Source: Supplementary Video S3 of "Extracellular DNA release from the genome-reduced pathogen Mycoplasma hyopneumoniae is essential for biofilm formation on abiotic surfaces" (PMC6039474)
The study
The authors grow this wall-less pig respiratory pathogen on glass and on porcine epithelial cells, and examine biofilm formation, extracellular DNA and differences in cell form within the population.

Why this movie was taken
To follow live cells in real time on an abiotic surface, especially unusually large cells ("large cell variants", up to about 2 µm or more; typical cells average about 0.5 µm). In vitro work used lab-adapted strain J. One greyscale panel, apparently phase contrast (100× oil), in which cells usually look dark; no fluorescent marker is evident. Images every 5 min; 280 frames. Scale bar 1 µm. The clock and its rainbow bar at lower right show elapsed time only.

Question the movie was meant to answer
Do the shape, size, darkness or number of the cells change over time, and if so how and when?

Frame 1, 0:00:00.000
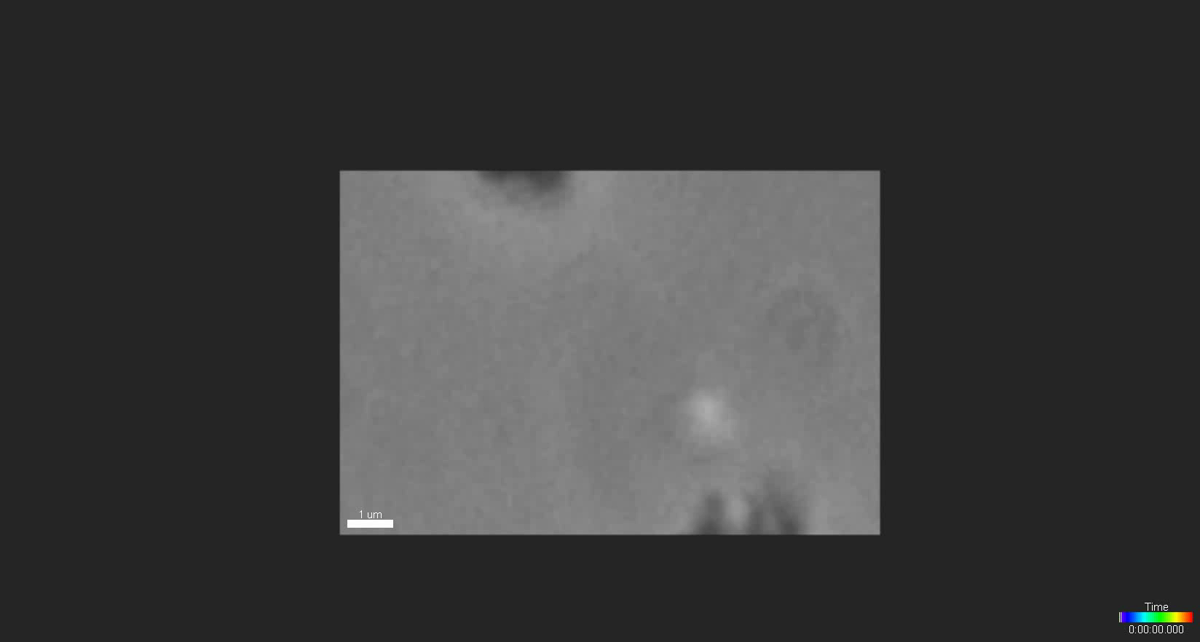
Mycoplasma hyopneumoniae is a wall-less bacterium: each cell is a small volume of cytoplasm and a reduced genome held by a single cholesterol-containing membrane. Without peptidoglycan, its shape depends on membrane tension, osmotic balance and attachment, so cells can round up, swell or deform. In pigs it adheres to the cilia of airway epithelium through surface adhesins; here lab-adapted cells sit on an abiotic surface, where the study asks about biofilm and cell form. Slow growth is known for this species, so hours of imaging are needed to tell whether large variants grow, divide, swell or lyse.

At the start the surface is sparsely occupied. One dense body, about 2 µm across where it meets the upper edge, is wide enough to be a large cell variant, though a clump cut off by the field is also possible. At the lower edge, two or three adjoining dark bodies probably form a small cluster. A faint ring of roughly 1.5 µm, barely denser than the medium, could be a thin, flattened cell, an emptied membrane or a cell out of focus. The bright spot of about 1 µm may likewise be a cell above the focal plane. Most of the surface is bare, and one frame cannot show which bodies are alive.

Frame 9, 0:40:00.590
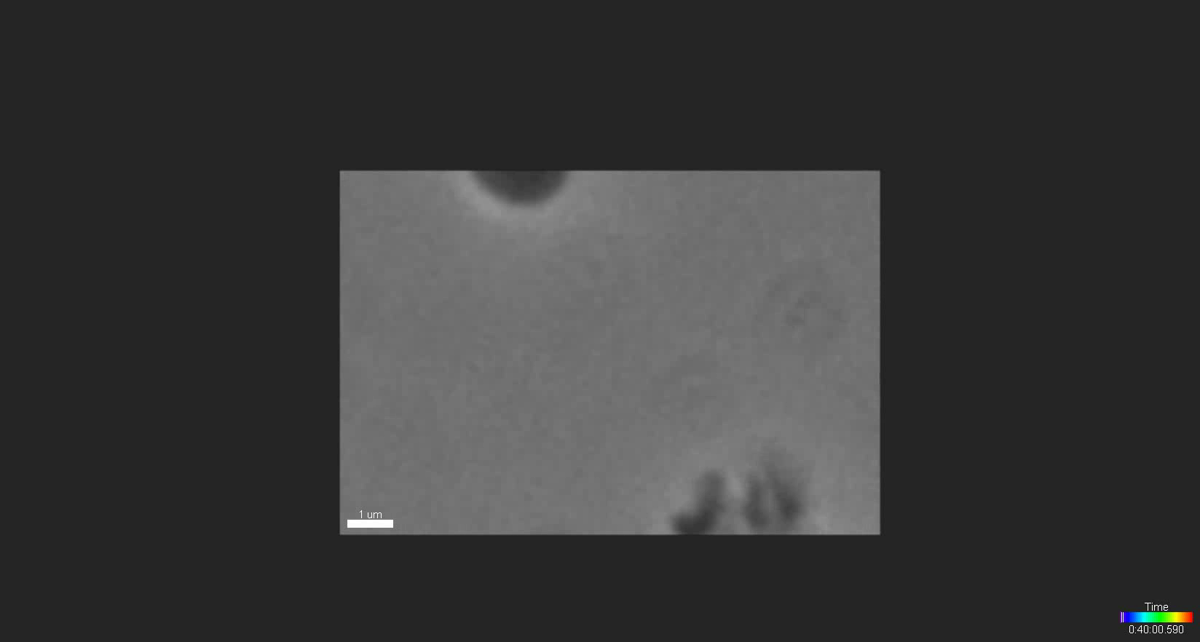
The large body at the upper edge becomes smoother and rounder while staying about 2 µm wide. For the first 20 min or so its outline is uneven, with a smaller lobe beside the main mass; the lobe then merges into the outline, leaving an even, dense arc by 40 min. A membrane without a wall tends to minimise its surface, so a lobed large cell rounding up, or two touching cells merging, would look like this. Turning of a clump or sharper focus could also contribute, and most of the body is outside the field. The unchanged width gives no evidence of growth.

The lower cluster shows more of itself after the first 5 min, probably through stage drift, then keeps its arrangement, so those cells are likely attached. An extra dark body above it at 5 min is gone by 15 min, perhaps a loosely held cell. The bright spots appear in a different place each time, which favours cells or particles drifting above the surface. The faint ring stays put, with a fainter one nearby, and neither gains density.

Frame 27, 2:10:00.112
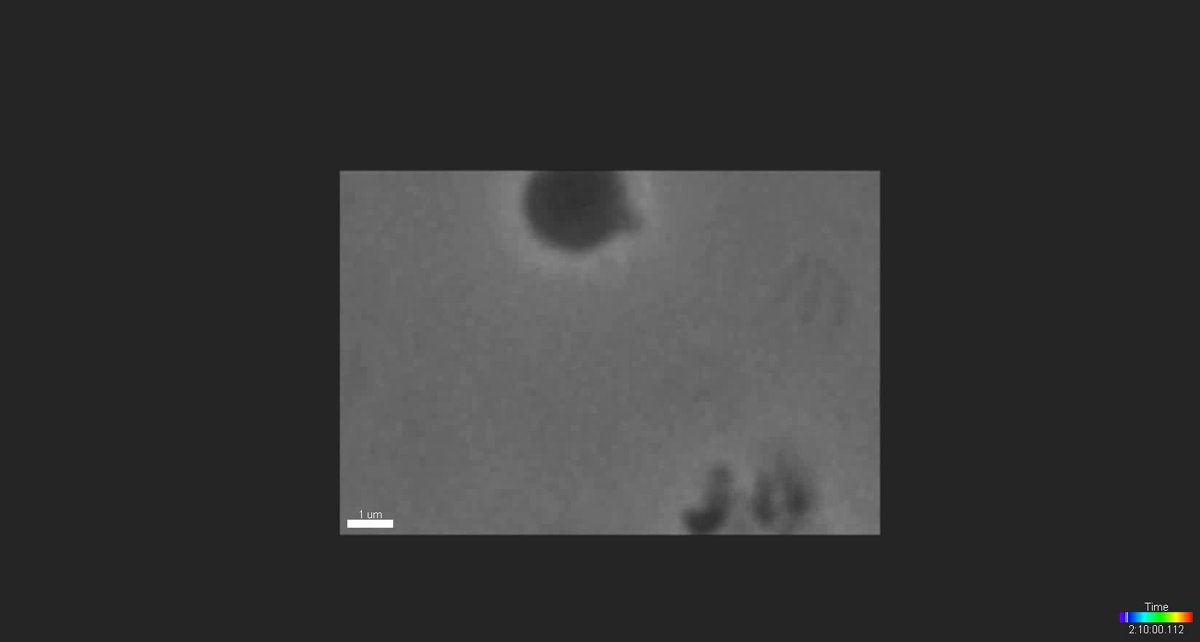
The large body moves independently of the attached cells, so it is probably loosely tethered or resting on the surface. It slips back until only its rim shows from about 1:30 to 1:45, edges forward, retreats again at 2:05, then comes about 1.5 µm farther into view within the next 5 min. The lower cluster shifts only a fraction of a micrometre, so stage drift cannot explain this. Gliding is not established for this species; Brownian jostling or fluid flow, here back and forth rather than directed, is more likely.

Now mostly in view, the body is round, evenly dense and about 2.1 µm wide, which fits a large cell variant with intact contents better than a loose clump, assuming it is the same body throughout. A projection of about 0.4 µm on its side could be a bud, a membrane lobe or a stuck ordinary-sized cell. The earlier smoothing and constant width were weak evidence for rounding or lack of growth, because a moving body was cut by the field edge. The cluster shows no clear growth or division.

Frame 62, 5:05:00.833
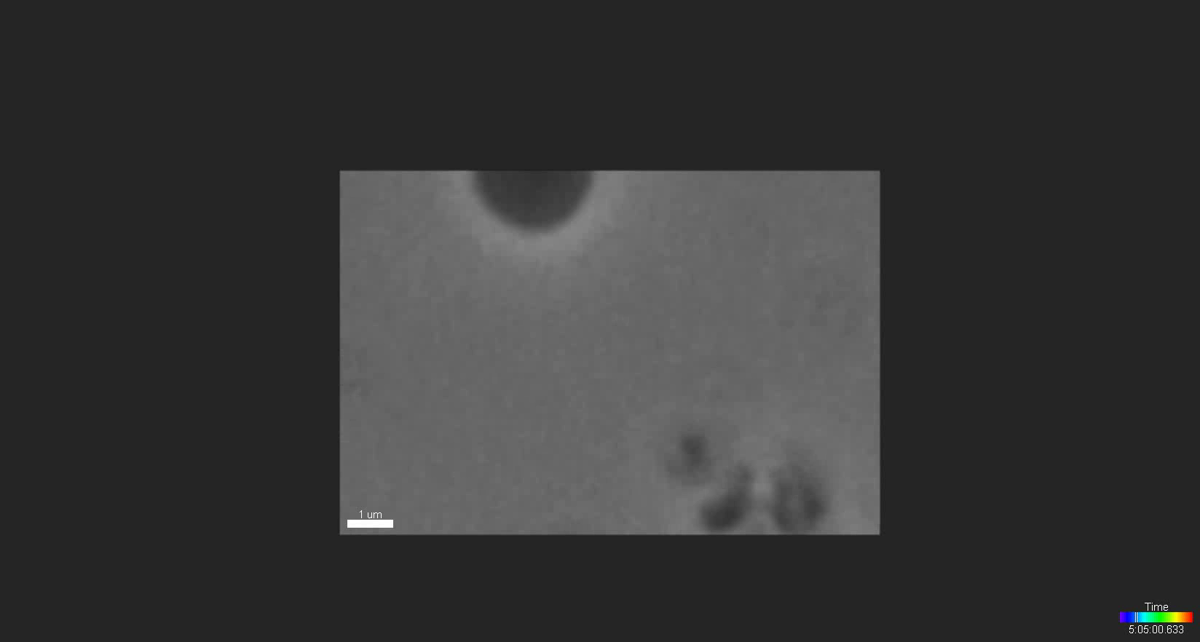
The large body changes shape sharply and recovers, as a wall-less cell can. It is round at 2:10 to 2:25, drawn into a pointed or angular form at 2:55 to 3:05, round again by 3:25, lobed with a shallow indentation at 4:05, and a smooth disc again by 4:35. Membrane tension drawing a deformed cell back to a sphere would explain both recoveries; turning of an asymmetric body is also possible for the lobing.

In its round states the cell widens steadily, from about 2.1 µm at 2:10 to 2.25 µm at 3:25 to 3:55 and 2.45 µm at 5:05, and stays evenly dense. It is lost from view for only a few minutes at a time and returns at the size it left, so replacement by another cell is unlikely; growth or slow swelling fits better than a sudden fusion.

A small cell has joined the attached group. It appears about 1 µm from the group by 3:10 and holds that position, while the existing members persist, so settling from suspension is likelier than division. Its blurred, changing outline suggests a loose tether or a slightly different focal depth. Another small cell at 4:05 and a large body at 2:40 did not remain, so attachment is selective or chancy.

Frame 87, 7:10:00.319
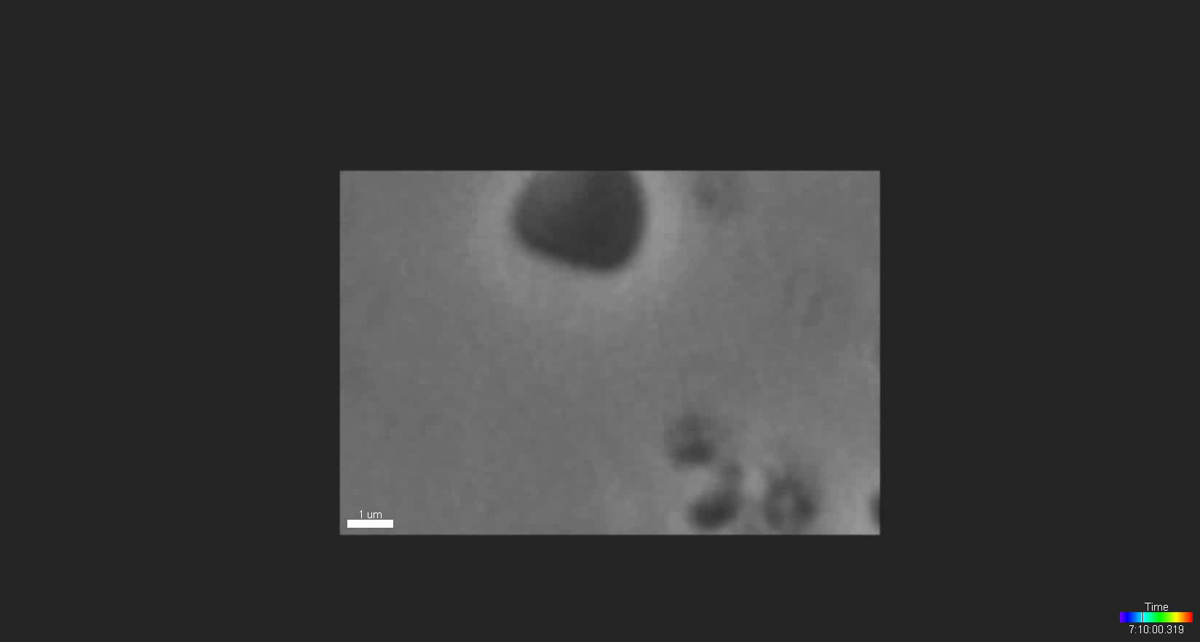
The large cell keeps deforming and recovering, as expected of a body held only by a flexible membrane. It is narrowed at 5:25 while a chain of small bodies lies against or over it, round by 5:45, bulged to one side at 6:30, round again by 6:50, and now a blunt triangle with one flattened side and a slightly less dense corner. Such repeated recovery makes the lobing at 4:05 more likely reversible deformation than two cells fusing. Local adhesion, flow or contact could pull it out of round, though rotation could also contribute.

In its round states the cell goes from about 2.5 µm across at 5:45 to nearly 2.7 µm at 6:50, continuing its slow widening. As a sphere it would have doubled in volume since 2:10, a rate compatible with growth, though slow swelling would look the same. Its contents stay dense, so there is no sign of lysis.

The chain and a blurred body beneath the cell at 6:10 do not stay. The small newcomer remains and looks broader and better defined, through firmer attachment, growth or focus. Another body at the field edge is present at both 6:50 and 7:10.

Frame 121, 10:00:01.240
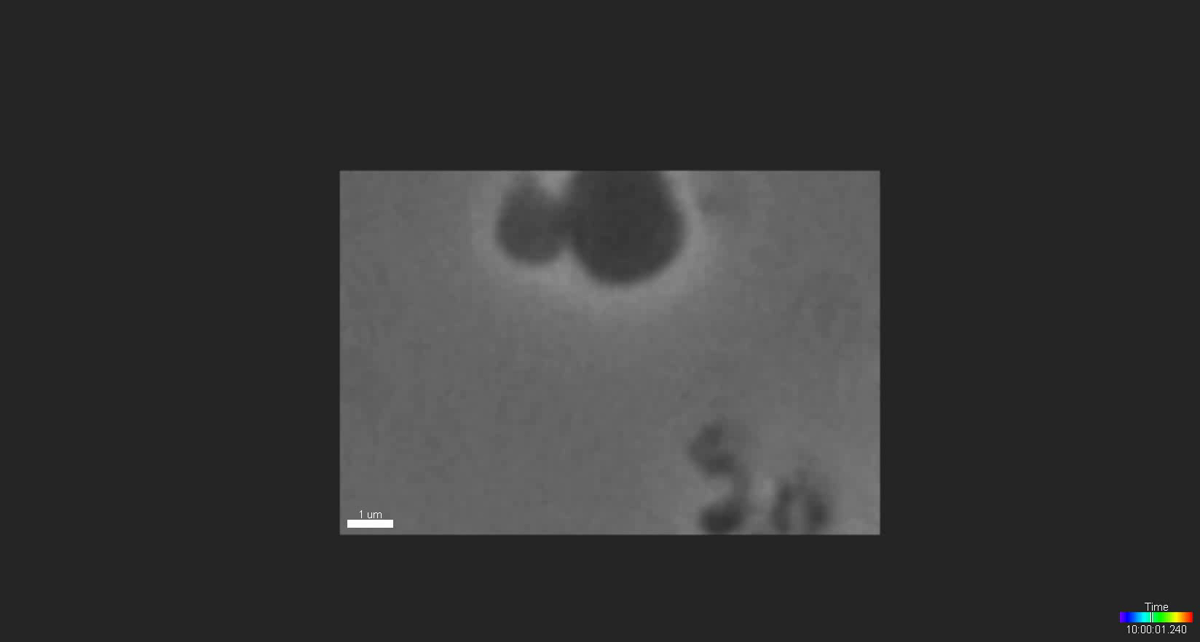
The large cell pinches into two unequal rounded bodies, and for the first time it does not recover its single shape. The paler corner seen at 7:10 is notched by 7:25 and clearly set off as a lobe by 7:35. A cleft deepens through 8:20 while the two parts stay folded together, and at 8:25 they are suddenly round and joined only at a narrow neck, which broadens again by 9:05. They are still together at 10:00.

The main body shrinks to about 2.2 to 2.3 µm as the lobe forms, from nearly 2.7 µm before. That favours unequal constriction or budding of one cell over a second cell rolling off it, so this is not the reversible deformation I preferred earlier, although no membrane severing is resolved. Both bodies then widen, from about 1.3 and 2.3 µm at 8:35 to 1.5 and 2.6 µm at 9:05, and change little after that. The smaller one pales as it widens, which suggests swelling or flattening more than growth, although focus could contribute.

The attached cells keep their arrangement, and the newcomer now appears linked to its neighbour by a thin bridge. A slight shared shift probably carried the edge body out of view.

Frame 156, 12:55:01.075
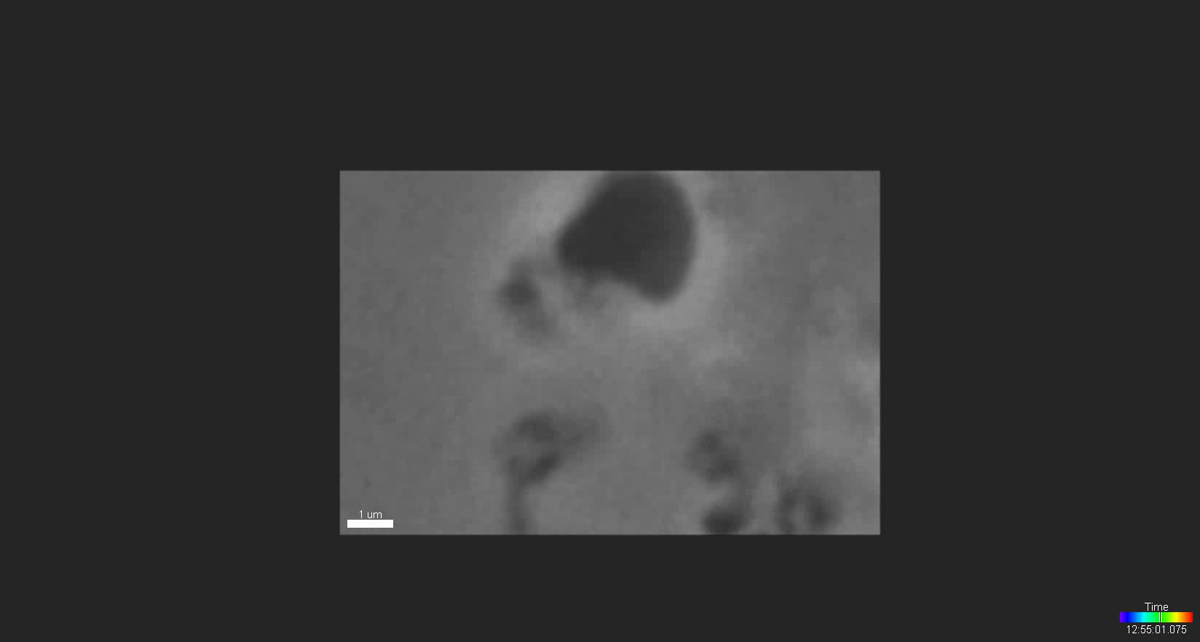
The pale lobe draws in, in place, to a narrow dense pair of small bodies, so the cell has probably given rise to small companions rather than reabsorbed its lobe. It is still a pale disc about 1.5 µm wide at 10:10, boxy and separated from the cell by a gap at 10:15, irregular at 10:20, and a dense dumbbell about 0.7 by 1.5 µm by 10:25. Its total darkness is about the same before and after, and the large cell gains nothing abrupt at that moment, so the material stayed outside. Condensing and constricting into two would look like this; a flattened lobe turning on edge would too, but by 11:20 and again at 12:35 two separate small bodies show, joined by a thread.

The large cell is a single rounded body about 2.75 µm across at 10:30 and about 2.9 µm at 12:25. It stays dense, briefly bulges at 11:55, and by 12:55 is a blunt triangle, indented on the side facing the small bodies, so contact or a tether may be pulling on its soft membrane.

The small bodies keep rearranging but stay close. A diffuse group on a stalk appears by 11:35 and repeatedly moves in and out of view, while the older attached cells hold their places without clear division.

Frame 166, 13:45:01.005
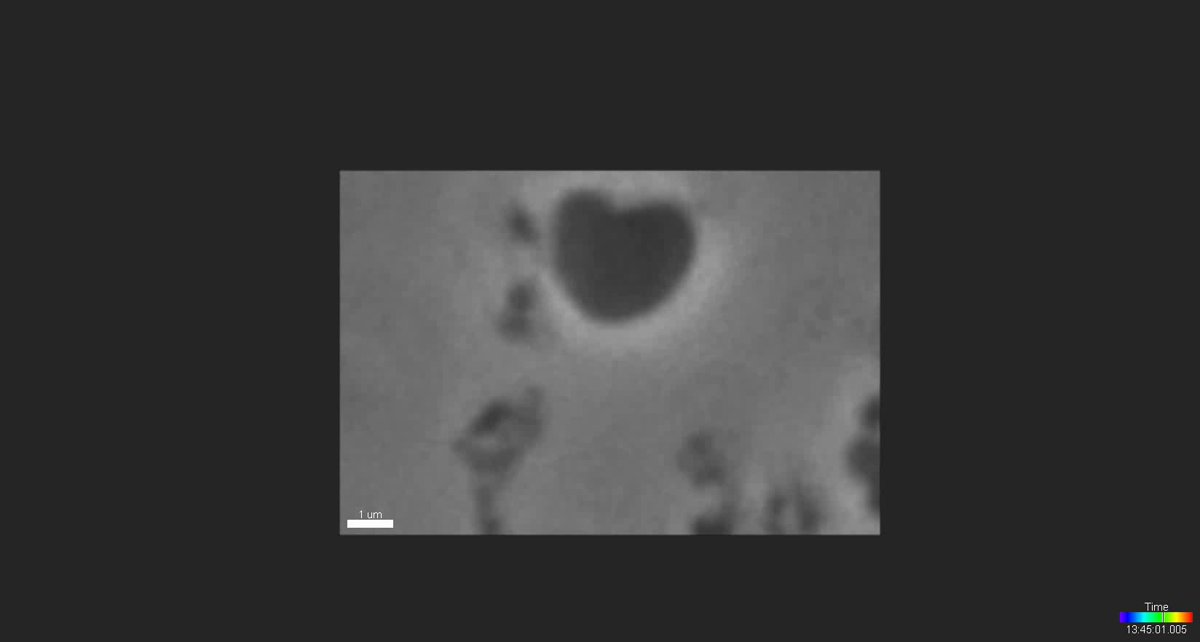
The large cell rounds up and then indents again within about 50 minutes, so it remains soft and intact. Its notch beside the small bodies deepens by 13:05 and persists to 13:20, then gives way to a nearly smooth disc about 3.0 µm across by 13:30. By 13:45 a new notch makes it heart-shaped, on the side away from the small bodies. That weakens my suggestion that their contact pulls the membrane in; flexing of slack membrane, or rotation of a two-lobed cell, fits better. It stays dense, with no lysis or separation, and its gain over 2.9 µm is within error.

The small bodies stay alongside and rearrange; by 13:05 three are resolved, and faint threads between them suggest a linked chain derived from the former lobe. The diffuse group swings several micrometres and returns on its stalk, so it is more likely an aggregate anchored by a flexible tether than cells settling at random. That tether could be membrane, extracellular DNA or other matrix. The attached cells hold their places, while another group enters at the field edge.

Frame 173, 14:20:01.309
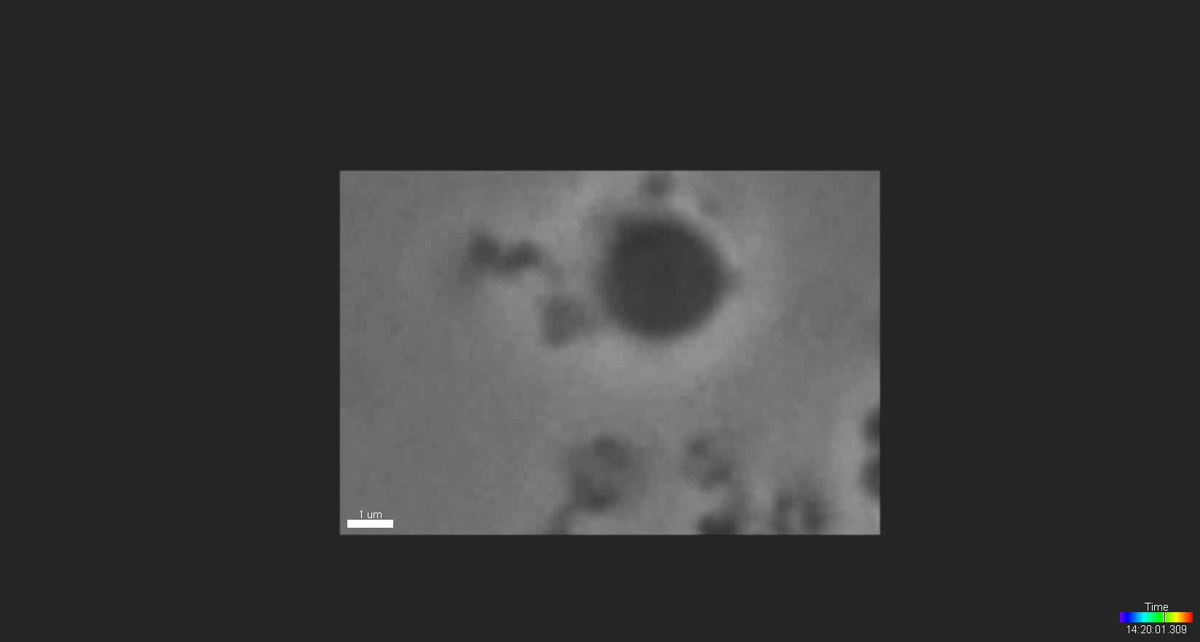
The large cell goes from heart-shaped to strongly two-lobed and back to round in 35 minutes, and it may lose a little material on the way. By 13:50 the lobe facing the small bodies is paler and uneven while the other stays dense; the cleft then widens, with a small knob in it by 14:00. At 14:10 one dense rounded mass carries a paler skirt, and by 14:20 only a round dense body remains, about 2.6 µm across against 3.0 µm at 13:30. Unlike the lobe that turned into small bodies at 10:10 to 10:25, this skirt leaves no equally large dense remnant in its place, so the cell probably drew most of it back in or tilted it out of view. Partial shedding would also fit the smaller width and the new pale body of about 1 µm alongside, though that could be the former pair of small bodies out of focus. There is no wholesale lysis.

The small chain swings outward but stays close. The stalked aggregate leaves, returns and ends beside the attached cells, supporting a flexible tether; those cells do not visibly divide.

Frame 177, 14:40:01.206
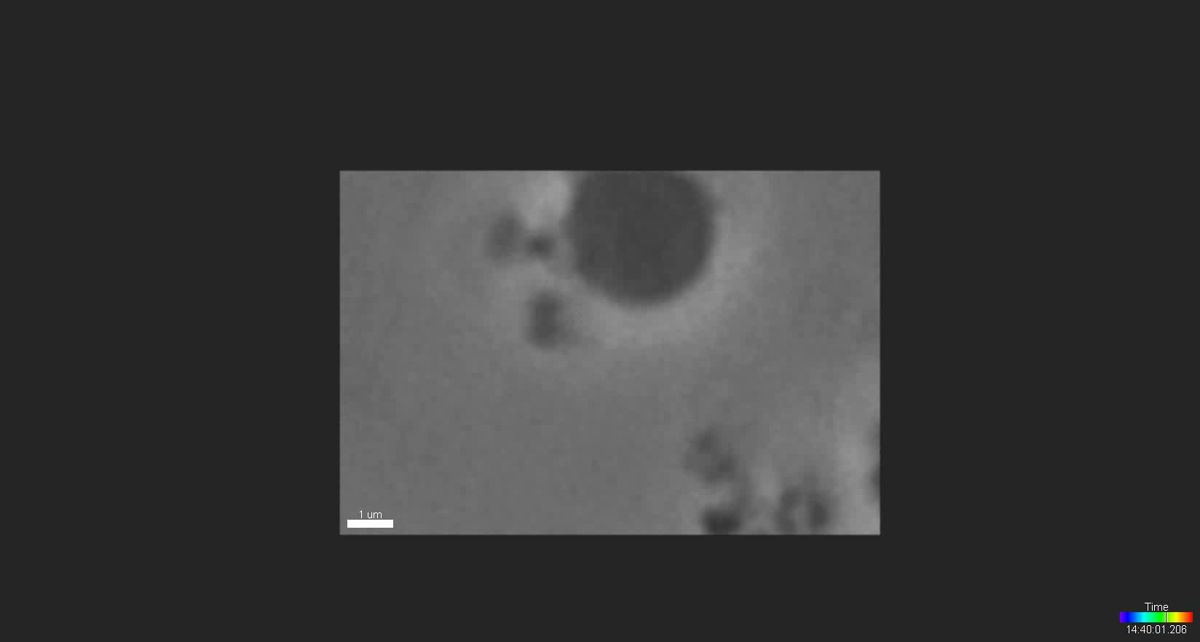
The large cell settles as a smooth disc and regains the width it had before its last lobing. It goes from about 2.6 µm at 14:20 to 2.85 at 14:25, 3.1 by 14:30 and nearly 3.2 by 14:35, then holds steady, looking slightly paler as it widens. If it stayed a sphere, its volume would have risen by about two thirds in the first 10 minutes, far faster than its earlier slow widening and too fast for growth. Flattening, swelling by water uptake, or a hidden lobe merging back are likelier, with a focus change possibly contributing. The return to more than 3.0 µm weakens my suggestion that material was shed, and the pale body alongside resolves into the familiar pair of small dense bodies, so it was probably that pair out of focus.

The cell slips about 1 µm partly out of view while the attached cells hold still, and its small companions stay close, consistent with loose tethering. The stalked aggregate leaves by 14:25; a blurred body at 14:30 may be it swinging through. There is no visible division or lysis.

